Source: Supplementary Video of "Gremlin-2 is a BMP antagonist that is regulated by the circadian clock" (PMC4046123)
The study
The authors ask whether tendon has a working clock of its own, which genes follow time of day in it, and how this relates to BMP signalling and calcium deposits. They use mouse tendons and cultured human tendon cells.

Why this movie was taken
It belongs to the first, descriptive part of the study. An Achilles tendon was dissected from a PER2::Luc reporter mouse, in which light emission reports the clock protein PER2 fused to luciferase, and kept as an explant in the presence of 100 nM dexamethasone, an agent known to synchronise peripheral clocks. Light was recorded on an Olympus LV200 bioluminescence microscope with a cooled EM-CCD camera. There is one panel, in false colour on dark blue; purple to pink appears to mean more light (no colour key is given). The outline of the tendon shaft is not marked in the movie. One image per hour for 4 days; printed clock 0 h to 95 h, 96 frames. No scale bar is visible.

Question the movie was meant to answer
How does the PER2::Luc signal in isolated tendon tissue behave over several days, and where in the tissue does it come from?

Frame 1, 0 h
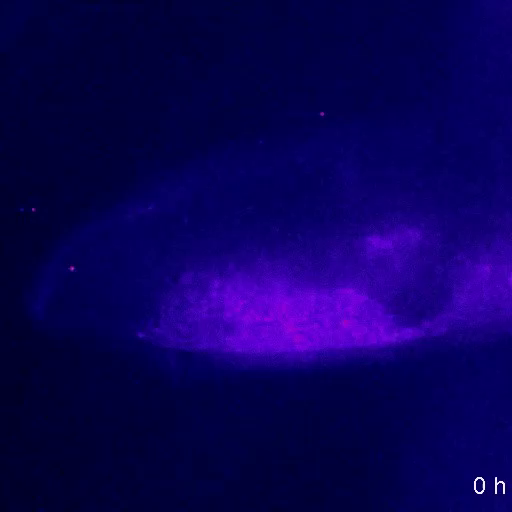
The tendon explant is a cord of collagen made and maintained by sparse tenocytes, and each of these cells can carry its own molecular clock. In mammalian cells generally, CLOCK and BMAL1 switch on *Per* and *Cry* genes; PER and CRY proteins accumulate, enter the nucleus, repress their own transcription and are then degraded, a loop of about 24 hours. Here PER2 is fused to luciferase, so light tracks the abundance of the clock protein itself, provided that substrate, oxygen and ATP are not limiting. Dexamethasone, acting through the glucocorticoid receptor, is known to induce *Per* genes and align cellular clocks. With the brain's pacemaker removed, the film tests whether tendon cells keep cycling, and cycle together.

At 0 h the cells already contain PER2::Luc, but unevenly. One broad, elongated region glows with brighter grains, probably cells or small clusters blurred by scatter through the matrix, while a smaller patch and a further stretch of tissue emit beyond a darker gap. A faint rim suggests tissue extending past the bright region with little signal; it may hold fewer cells, less reporter or poorly surviving cells. Isolated pinpoints outside it are probably detector events, not cells. One frame cannot reveal whether PER2 is rising or falling.

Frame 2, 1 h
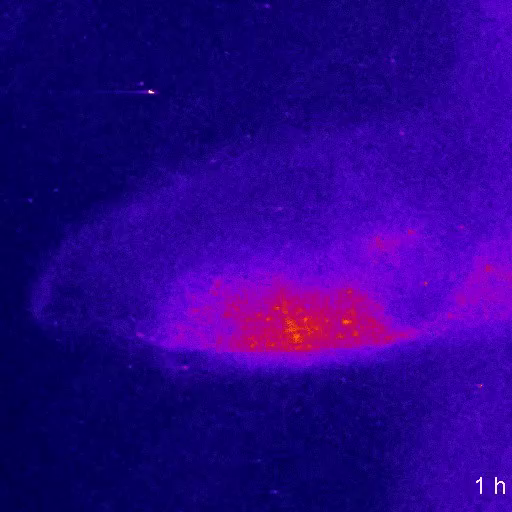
The explant looks about twice as bright after one hour, but the film gives no evidence that its cells have made more PER2::Luc. The empty medium around the tissue more than doubles as well, by about 2.2-fold, while the main region gains about 2.0-fold, the stretch beyond the gap about 1.8-fold and the smaller patch about 1.7-fold. A step shared by cells and cell-free medium is best explained by a change in exposure or display between the first two images. It probably hides whatever the cells did in this hour, although dexamethasone can induce *Per* transcription that quickly in other cells.

The pattern is more informative than the level. The same regions emit in the same places, so no new cell population has been recruited. Within the main region, light now resolves into discrete foci, probably single tenocytes or small clusters whose reporter levels differ. The weakly glowing tissue out to the rim is clearer, which supports its being part of the explant. From this image on, a rise in tissue without a rise in the medium can be credited to the cells.

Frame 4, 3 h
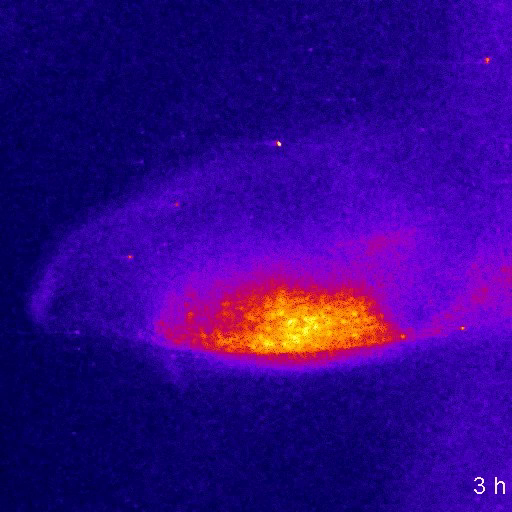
Cells in the main region are now accumulating PER2::Luc faster than they destroy it, most steeply in the last hour. Emission climbs from 1 to 2 h and jumps by 3 h, and the scattered foci become a dense field of bright grains, so many cells or small clusters are rising together rather than a few outliers. Glucocorticoid-induced *Per2* transcription, a shared rising clock phase, or both would give this timing.

The smaller patch and the stretch beyond the gap barely change, and the surroundings stay about as dim as before. That weakens a change in exposure or offset as the explanation for this interval, and makes substrate loading alone less likely, though luciferin could still be entering a thicker or denser region more slowly. The quieter areas probably contain fewer responsive cells, or cells in another phase. The glow spreading past the tissue edge is probably scattered light, not new cells. A fall and a second rise are still needed to show a rhythm.

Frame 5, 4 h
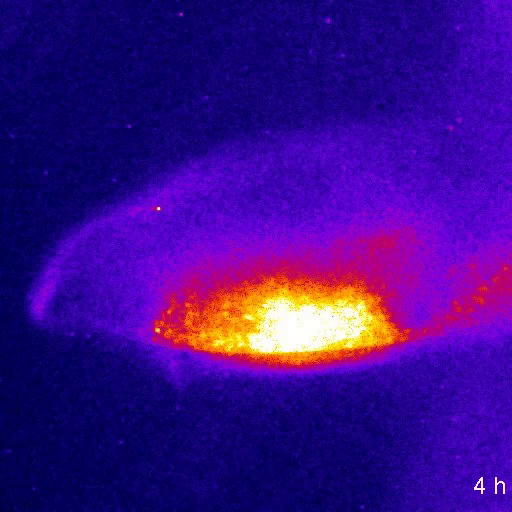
The rise in PER2::Luc continues through the fourth hour, so production still outpaces degradation across most of the main region. Its core now reaches the top of the display range, hiding differences between cells there and any slowing of accumulation. Toward the tapering end, grains that were weak an hour ago now stand out, as expected if many cells respond together but from different starting levels.

The quieter tissue is joining in. Along the stretch beyond the gap, separate foci appear, probably individual cells or small clusters, which makes scatter from the main region an unlikely source. The smaller patch and the curved rim with its blunt end also brighten modestly, while the far surroundings change little. This weakens the earlier idea that these areas are in another phase: fewer or weaker emitters rising with the rest fits better. Dexamethasone reaching all these cells would explain the shared direction, although continuing luciferin entry could still add to it.

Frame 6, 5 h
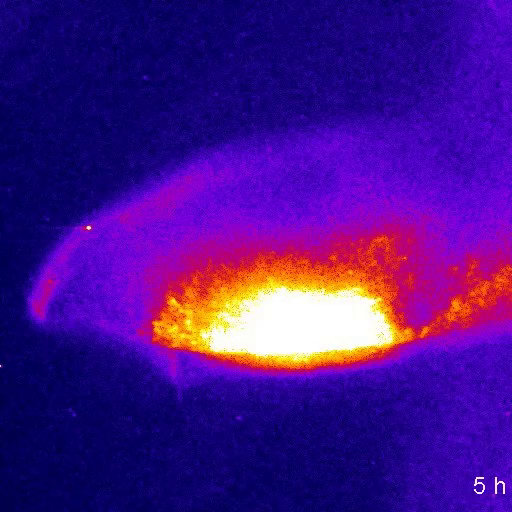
PER2::Luc is still accumulating across the explant at 5 h, and the weakly emitting tissue is now clearly part of the rise. In the stretch beyond the gap, the few foci of an hour ago become a nearly continuous band of bright grains. Grains also emerge in the smaller patch, and the curved rim and its blunt end strengthen while the far surroundings stay dark. Local cells are therefore probably raising their own reporter, although scatter from the core may add to the patch beside it.

Slow luciferin entry now looks less likely as the main cause: a small molecule should cross a thin rim well within five hours, yet the rim is still gaining light. Continued translation of *Per2* mRNA, with PER2 made faster than it is degraded, fits better. The display-saturated core spreads toward the tapering end while the tissue outline holds, consistent with neighbouring cells crossing the ceiling rather than moving. Whether the core's rise is slowing cannot be judged.

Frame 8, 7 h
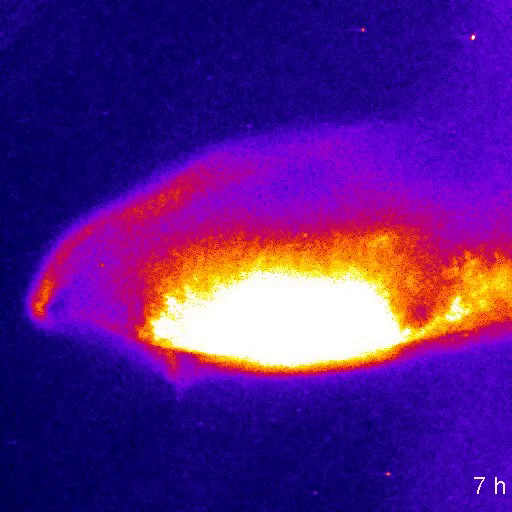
The tenocytes are still making PER2::Luc faster than they degrade it. The curved rim, still below the display ceiling, gains light in both hourly steps with no clear slowing, so the explant has probably not reached its peak. Grains at the tapering end rise one after another to the ceiling and merge into the saturated core by 7 h, and some foci in the stretch beyond the gap reach it too.

The rim itself now shows grainy emission at its blunt end and midway along, where scatter from the core should give only a smooth halo. Living cells there probably express the reporter, which makes the poor survival suggested at 0 h less likely for those parts. They might lie in a sheath or at a folded edge. A small dark spot persists in the gap, perhaps sparse in cells.

So long a rise fits clock-driven *Per2* transcription following, or overlapping, the dexamethasone response, but only a later fall and second rise could show a cycle.

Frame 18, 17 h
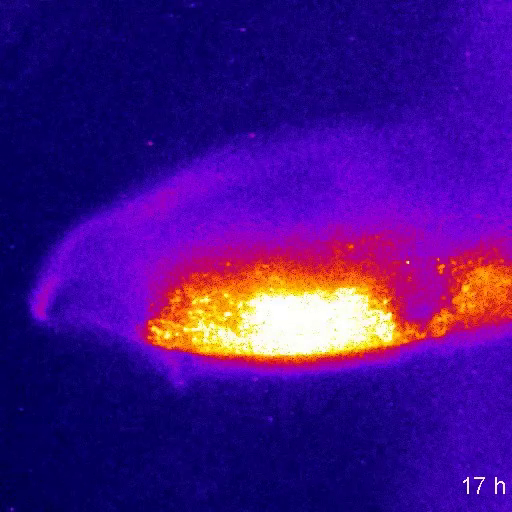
The explant has passed its first PER2::Luc peak, and degradation now outpaces synthesis. The rim, which never reaches the display ceiling, is brightest around 10 to 11 h, is back near its 7 h level by 14 h, and falls well below it by 17 h. The stretch beyond the gap is brightest near 11 h, at most about an hour later, before fading too, so the explant turns almost together this first time, as expected after a shared resetting signal. The core's own peak is hidden by saturation, but its saturated area shrinks, from the tapering end first. Those cells may simply have been weaker emitters, not earlier ones.

As the glare recedes, the same region resolves into many separate foci, so cells dim in place rather than a few dropping out. In other cells, PER–CRY repression shuts down *Per2* transcription while CK1 phosphorylation sends PER2 to the proteasome; that probably happens here. A fading dexamethasone response, or luciferin or ATP running down, could also lower light. Recovery would argue against depletion and death.

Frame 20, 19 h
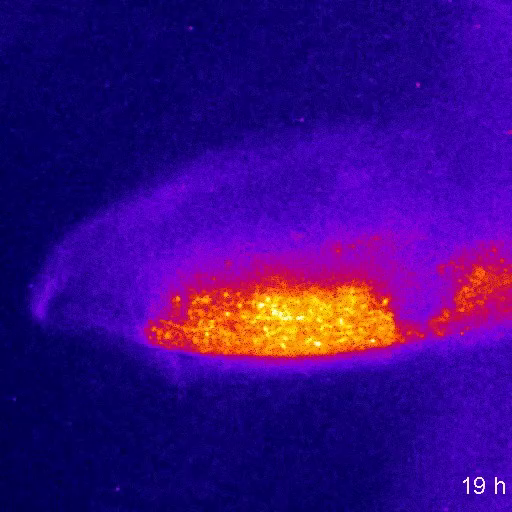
The tenocytes are now clearing PER2::Luc across the whole explant, with breakdown well ahead of synthesis. The main region's saturated core breaks up by 18 h and by 19 h is almost entirely below the display ceiling, exposing differences between its cells: many separate foci, only a few still at the top. The tapering end, the stretch beyond the gap and the rim dim over the same two hours. The brightest foci remain central while the tapering end falls alongside them, supporting weaker emission there rather than an earlier phase.

Such a shared fall needs a short-lived reporter as well as reduced synthesis; in other cells PER2::Luc lasts only a few hours once production drops. Oxygen shortage in the thick core is a poor sole explanation, because the thin, better-supplied rim is fading too. The halo beside the core shrinks with it, as scattered light should, but grains persist in the smaller patch, so cells there do emit. General luciferin depletion remains possible until light recovers.

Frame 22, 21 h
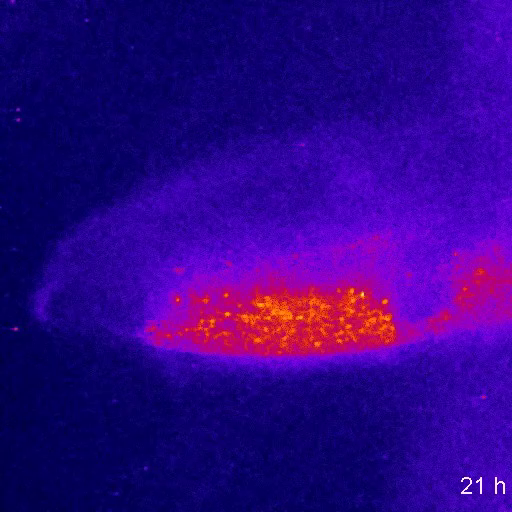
The tenocytes continue to clear PER2::Luc, and although the hourly losses are beginning to shrink, light is still falling clearly at 21 h, so the trough lies ahead. Emission drops at both hourly steps in the core, the stretch beyond the gap and the smaller patch, while the rim fades almost into the haze around it. Such a shared decline fits synchronised repression of *Per2* combined with ongoing proteasomal destruction: with little new protein being made, each hour removes a share of what is left and so a smaller amount. Falling luciferin would also dim every region.

With nearly all of the core now below the display ceiling, its cells can be compared. Several foci hold their positions from 19 h, including isolated ones at the tapering end and beside the gap, and stand out more as the glow between them subsides. They are probably cells with more reporter or lying nearer the focal plane, with less scattered light from deeper neighbours around them; a slightly later phase is possible. Their persistence argues against wholesale cell death, but only a second rise would rule out run-down.

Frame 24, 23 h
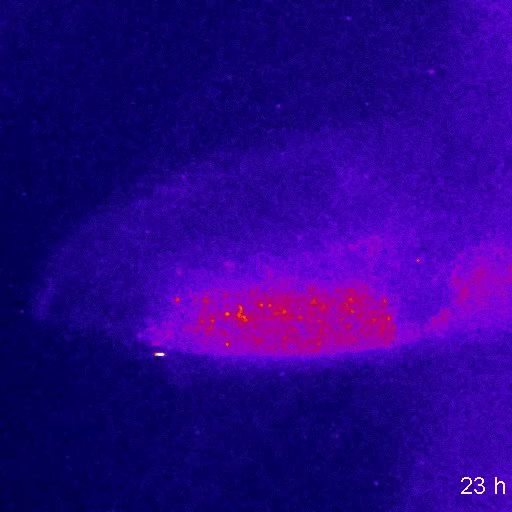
The tenocytes are still losing PER2::Luc faster than they replace it, and the explant has not reached its trough by 23 h. Emission falls at both hourly steps. Most bright foci of the core sink into a dim, even glow, the stretch beyond the gap loses its distinct grains, and the rim is barely visible except at its blunt end. If the rhythm is near 24 h with a peak around 10 to 12 h, the turn should come soon.

The cells do not fade equally. The large central cluster, among the brightest at 21 h, drops sharply, whereas a small cluster nearer the tapering end outshines it by 23 h. Fixed differences in depth or scatter alone should preserve that ranking, so slightly different phases or PER2 degradation rates now seem more plausible, though photon noise could contribute. The brilliant dash beside the tapering end lasts one frame and is probably a detector hit, not a cell. Run-down remains possible until light recovers.

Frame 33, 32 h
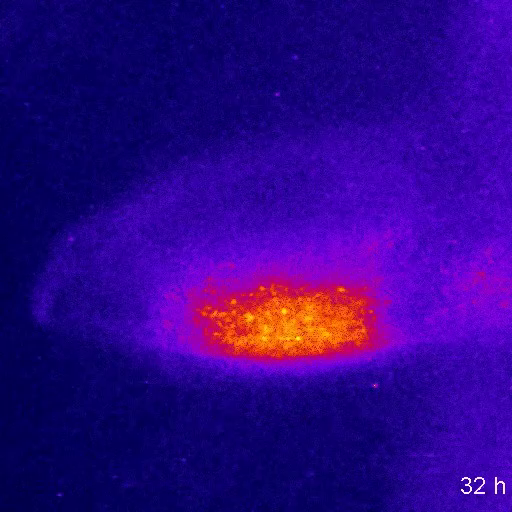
The tenocytes have started a second wave of PER2::Luc synthesis, so the first fall was not simply death or exhaustion of luciferin. At the core's centre, emission bottoms out near 25 h, is rising by 27 h and gains a little more each hour to 32 h. The background mentions no renewed stimulus, so this probably reflects the cells' own loop: as PER–CRY repressors are degraded, CLOCK–BMAL1 is released to transcribe *Per2* again. One persistent focus stands out at the trough and stays bright in place as neighbours recover, suggesting an established cell with more reporter rather than a newcomer.

Recovery is uneven. The central core leads, its end facing the gap turns about an hour later, and the tapering end turns near 27 h and stays weak; the rim's blunt end brightens slightly. The stretch beyond the gap keeps dimming to about 28 h and shows only scattered grains at 32 h. A phase lag of about 3 h fits, longer than any difference at the first maximum, but poorer synchrony, cell loss or a focus change could contribute. A second peak is needed to estimate the period.

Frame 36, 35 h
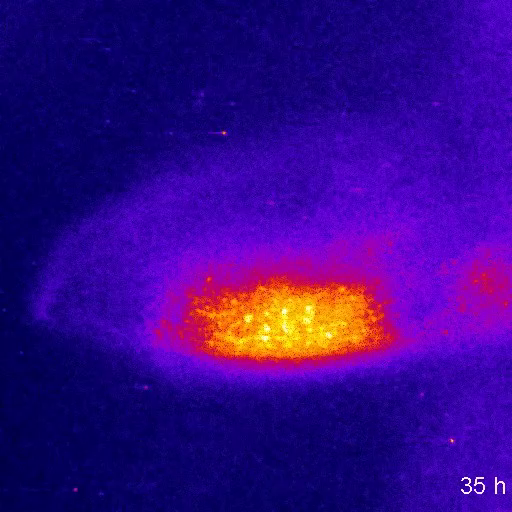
The tenocytes are still building their second wave of PER2::Luc, with synthesis ahead of breakdown at each hourly step to 35 h, though the core's gains shrink from hour to hour as it nears a crest. The core brightens as a whole, and foci already present at 32 h intensify in place until a handful approach the display ceiling. This fits established cells rising together through renewed *Per2* transcription, from different reporter levels, rather than new cells arriving.

The stretch beyond the gap now recovers clearly, its scattered grains joining into a brighter patch. Living, rhythmic cells therefore remain there, which supports a phase lag over wholesale cell loss. The rim gains little.

If the period is near 24 h, the core should crest about now. Yet most of it is still below the ceiling that it saturated by 7 h, so this wave looks smaller so far. The first may have been boosted by dexamethasone or luciferin loading; partial drift out of synchrony or falling substrate could also contribute.

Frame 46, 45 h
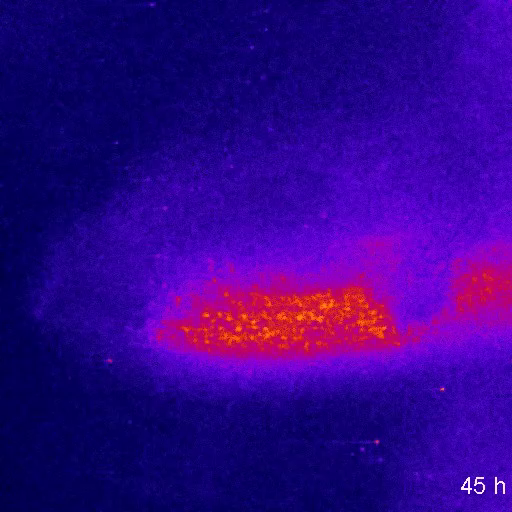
The explant has completed a second PER2::Luc peak, and breakdown again outpaces synthesis in most tenocytes. The core's centre crests near 37 h, slightly later than I predicted, then falls steeply from 42 to 45 h. PER–CRY repression of *Per2* plus PER2 degradation probably drives this, as in the first fall. Recovery followed by a second decline strongly supports a self-sustained tissue clock, though the first wave's dexamethasone component makes the period uncertain.

The cells do not turn together. The crest spreads outward: the core's end facing the gap peaks near 39 h and the tapering end near 40 h, leaving separate foci of similar strength by 45 h. The stretch beyond the gap climbs to about 41 h, some 4 h after the centre, and at 45 h still outshines its 35 h level, whereas the rim, which crested with the core, has nearly faded. Some cells gaining light while others lose it cannot come from shared luciferin loss alone and strengthens a regional phase lag. The smaller peak could partly reflect this spread of phases.

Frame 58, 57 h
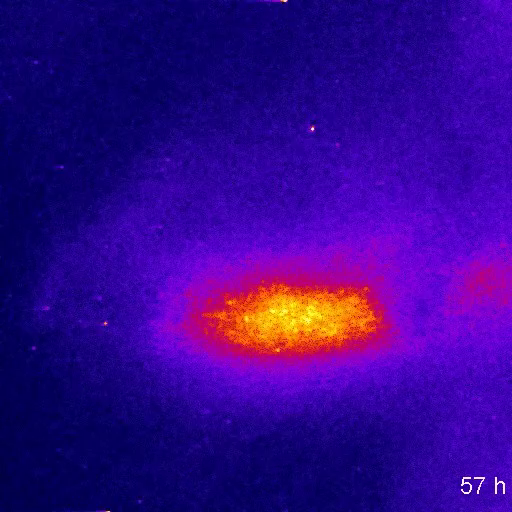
The tenocytes have passed a second PER2::Luc trough and begun a third wave of synthesis, so the cycle repeats with no renewed stimulus reported. The core's centre dims until about 48 h, recovers by 51 h and climbs steeply to 55 h, with a smaller gain by 57 h. Its troughs near 25 and 48 h suggest a period of about 23 h, a better estimate than one using the dexamethasone-affected first peak. Renewed CLOCK–BMAL1 drive as PER–CRY repression lifts probably powers the rise.

The central core leads again. Its end facing the gap turns near 50 h, the tapering end near 52 h, and the stretch beyond the gap only near 53 h, with a small but clear upturn by 57 h. The tapering end is still dimmer than at 45 h, although one focus toward it persists through the trough. This recurring order strengthens a regional phase lag. The crisp foci merge into a diffuse central glow, perhaps because deeper cells lead those near the focal plane. The core's margin, sharp in the first day, is also about twice as blurred, so a gradual focus shift or thickening of the tissue probably contributes.

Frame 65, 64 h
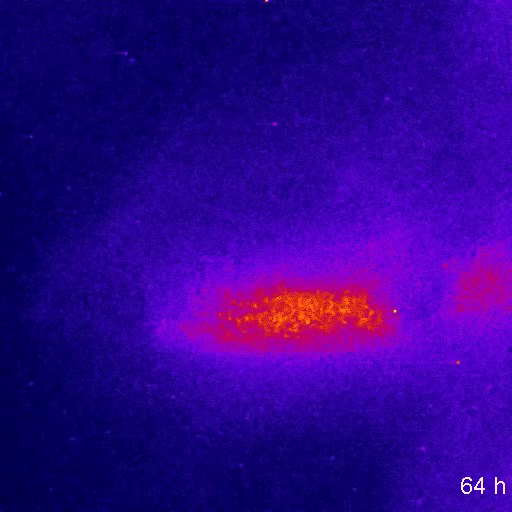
The core tenocytes have passed a third PER2::Luc peak, so their loop has turned again from net synthesis to net breakdown. Emission crests at about 57 to 58 h, slips by 60 h and falls clearly through 62 to 64 h, probably as PER–CRY repression returns. The previous core peak was near 37 h, giving an interval of about 20 to 21 h against 23 h between troughs. The broad crests make a period of roughly 21 to 23 h the safest reading. Almost no part of the core reaches the display ceiling this time, consistent with damping through drifting phases, falling substrate or fewer healthy cells, and with light lost to blurring.

The stretch beyond the gap again runs late: it brightens to about 61 to 62 h, some 4 h after the centre, and by 64 h has only begun to dim. Loss of luciferin alone cannot explain its rise from 58 to 61 h while the core falls. The tapering tip peaks near 58 to 59 h and then dims with the core. As the central glow subsides, separate foci re-emerge, as they did in the second fall, although the tissue margin stays as blurred as at 57 h. Cells near the focal plane may therefore lag deeper ones, but the gradual loss of focus has not reversed.

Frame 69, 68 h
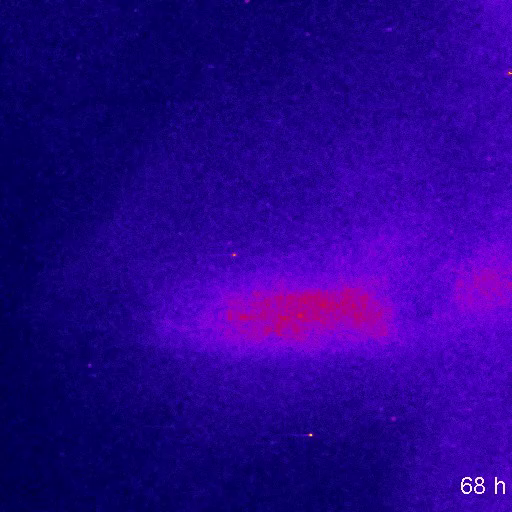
The tenocytes are now clearing PER2::Luc in every emitting region, because the late cells have joined the core in its third decline. The core loses light at each hourly step from 64 to 68 h, as expected if PER–CRY repression holds *Per2* synthesis down while existing PER2 is degraded. The stretch beyond the gap also falls at every step, slowly to 65 h and faster afterwards, and the tapering tip keeps dimming.

The stretch's previous maximum was near 41 h and its latest near 61 h, so its peaks lie about 20 to 21 h apart, the same as the core's. It therefore seems to run at much the same pace but about 4 h behind, rather than on a markedly slower clock.

One central focus keeps its place through the fall and is only faint by 68 h, probably an established cell or cluster with more reporter. With troughs near 25 and 48 h, the core should turn around 71 h; a fourth rise would argue against run-down.

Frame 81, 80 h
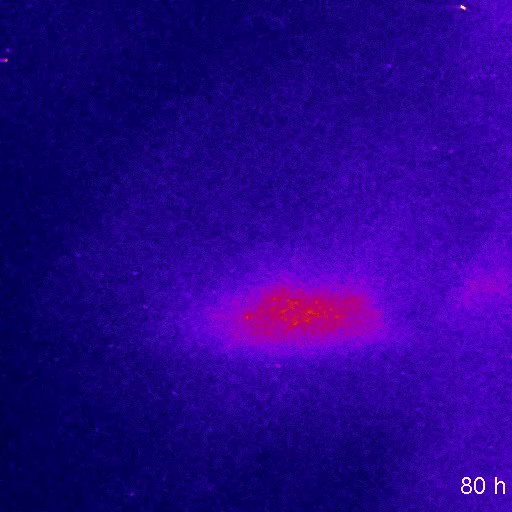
The core tenocytes have passed a third PER2::Luc trough and made a fourth wave, so the tissue clock still cycles more than three days after isolation. Emission at the centre is lowest near 71 h, as predicted, edges up from 72 h and climbs to about 78 h. By 80 h the brightest central grains have faded slightly, so synthesis and breakdown are probably near balance at the crest. Troughs near 25, 48 and 71 h lie 23 h apart, and crests near 37, 57 and 78 h lie 20 to 21 h apart, so a period of roughly 21 to 23 h remains the fair reading.

The centre leads again. The tapering end turns near 74 h and stays dim, and the stretch beyond the gap fades until about 75 h and brightens only modestly by 80 h, some 4 h behind, so its lag persists without obviously growing. One focus on the tapering side of the core keeps its place through the rise, probably an established cell or cluster. Every region remains below the display ceiling, consistent with damping, but renewed synthesis argues against run-down as the cause of each fall.

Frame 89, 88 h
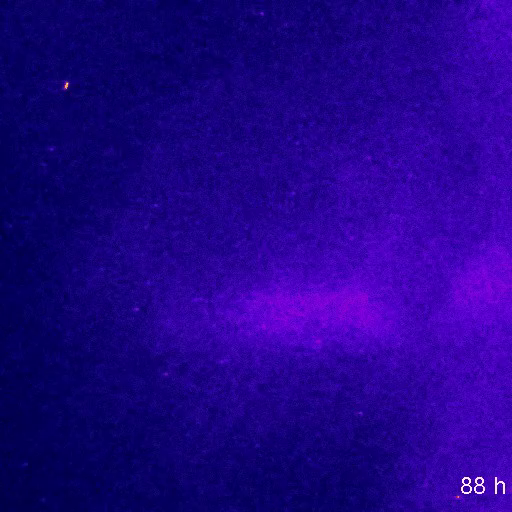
The core tenocytes have entered a fourth decline, with PER2::Luc breakdown overtaking synthesis just after the crest near 78 h. Central light changes little to 81 h, is clearly lower by 83 h and keeps falling to a faint glow at 88 h, as returning PER–CRY repression would predict.

The core does not fade evenly. Its centre dims from about 79 h, whereas the end facing the gap holds its level to about 82 h before falling. Cells there probably run about 2 h later, as at the two previous crests, so the phase lag begins within the core. By 86 to 88 h that end looks as bright as the centre, but the general haze is stronger on that side, so its true emission may still be lower. The focus on the tapering side is lost by 83 h, falling with its neighbours as a rhythmic cell or cluster would.

The stretch beyond the gap brightens until about 83 to 84 h, again some 5 h after the core, then dims. This opposition again argues against shared luciferin loss. With a period of 21 to 23 h and a last trough near 71 h, the core should turn between about 92 and 94 h.

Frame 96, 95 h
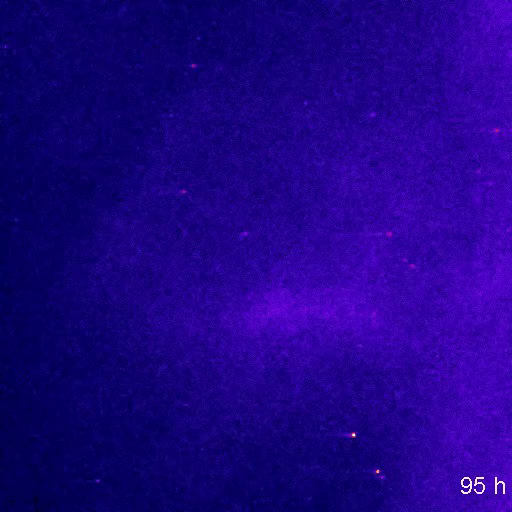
The core tenocytes have nearly reached a fourth PER2::Luc trough, with breakdown slowing until it roughly matches synthesis. Their light falls through 90 h, more slowly to about 93 h, then barely changes to 95 h. No rise is visible, so the turn I predicted for 92 to 94 h is late or too faint to detect. Already about 24 h have passed since the trough near 71 h, but without a fifth rise this last interval cannot be used to measure the period: a small upturn could be hidden beneath the steady loss of light.

The faint remainder is strongest at the centre of the core, where every earlier recovery began, but no region yet shows renewed *Per2* synthesis. The stretch beyond the gap sinks nearly into the haze by 93 h.

The film thus shows four waves of decreasing strength, the later ones clearly led by the centre of the core. It ends before a fifth rise could separate this trough from late run-down; the sharp flashes are probably detector hits.

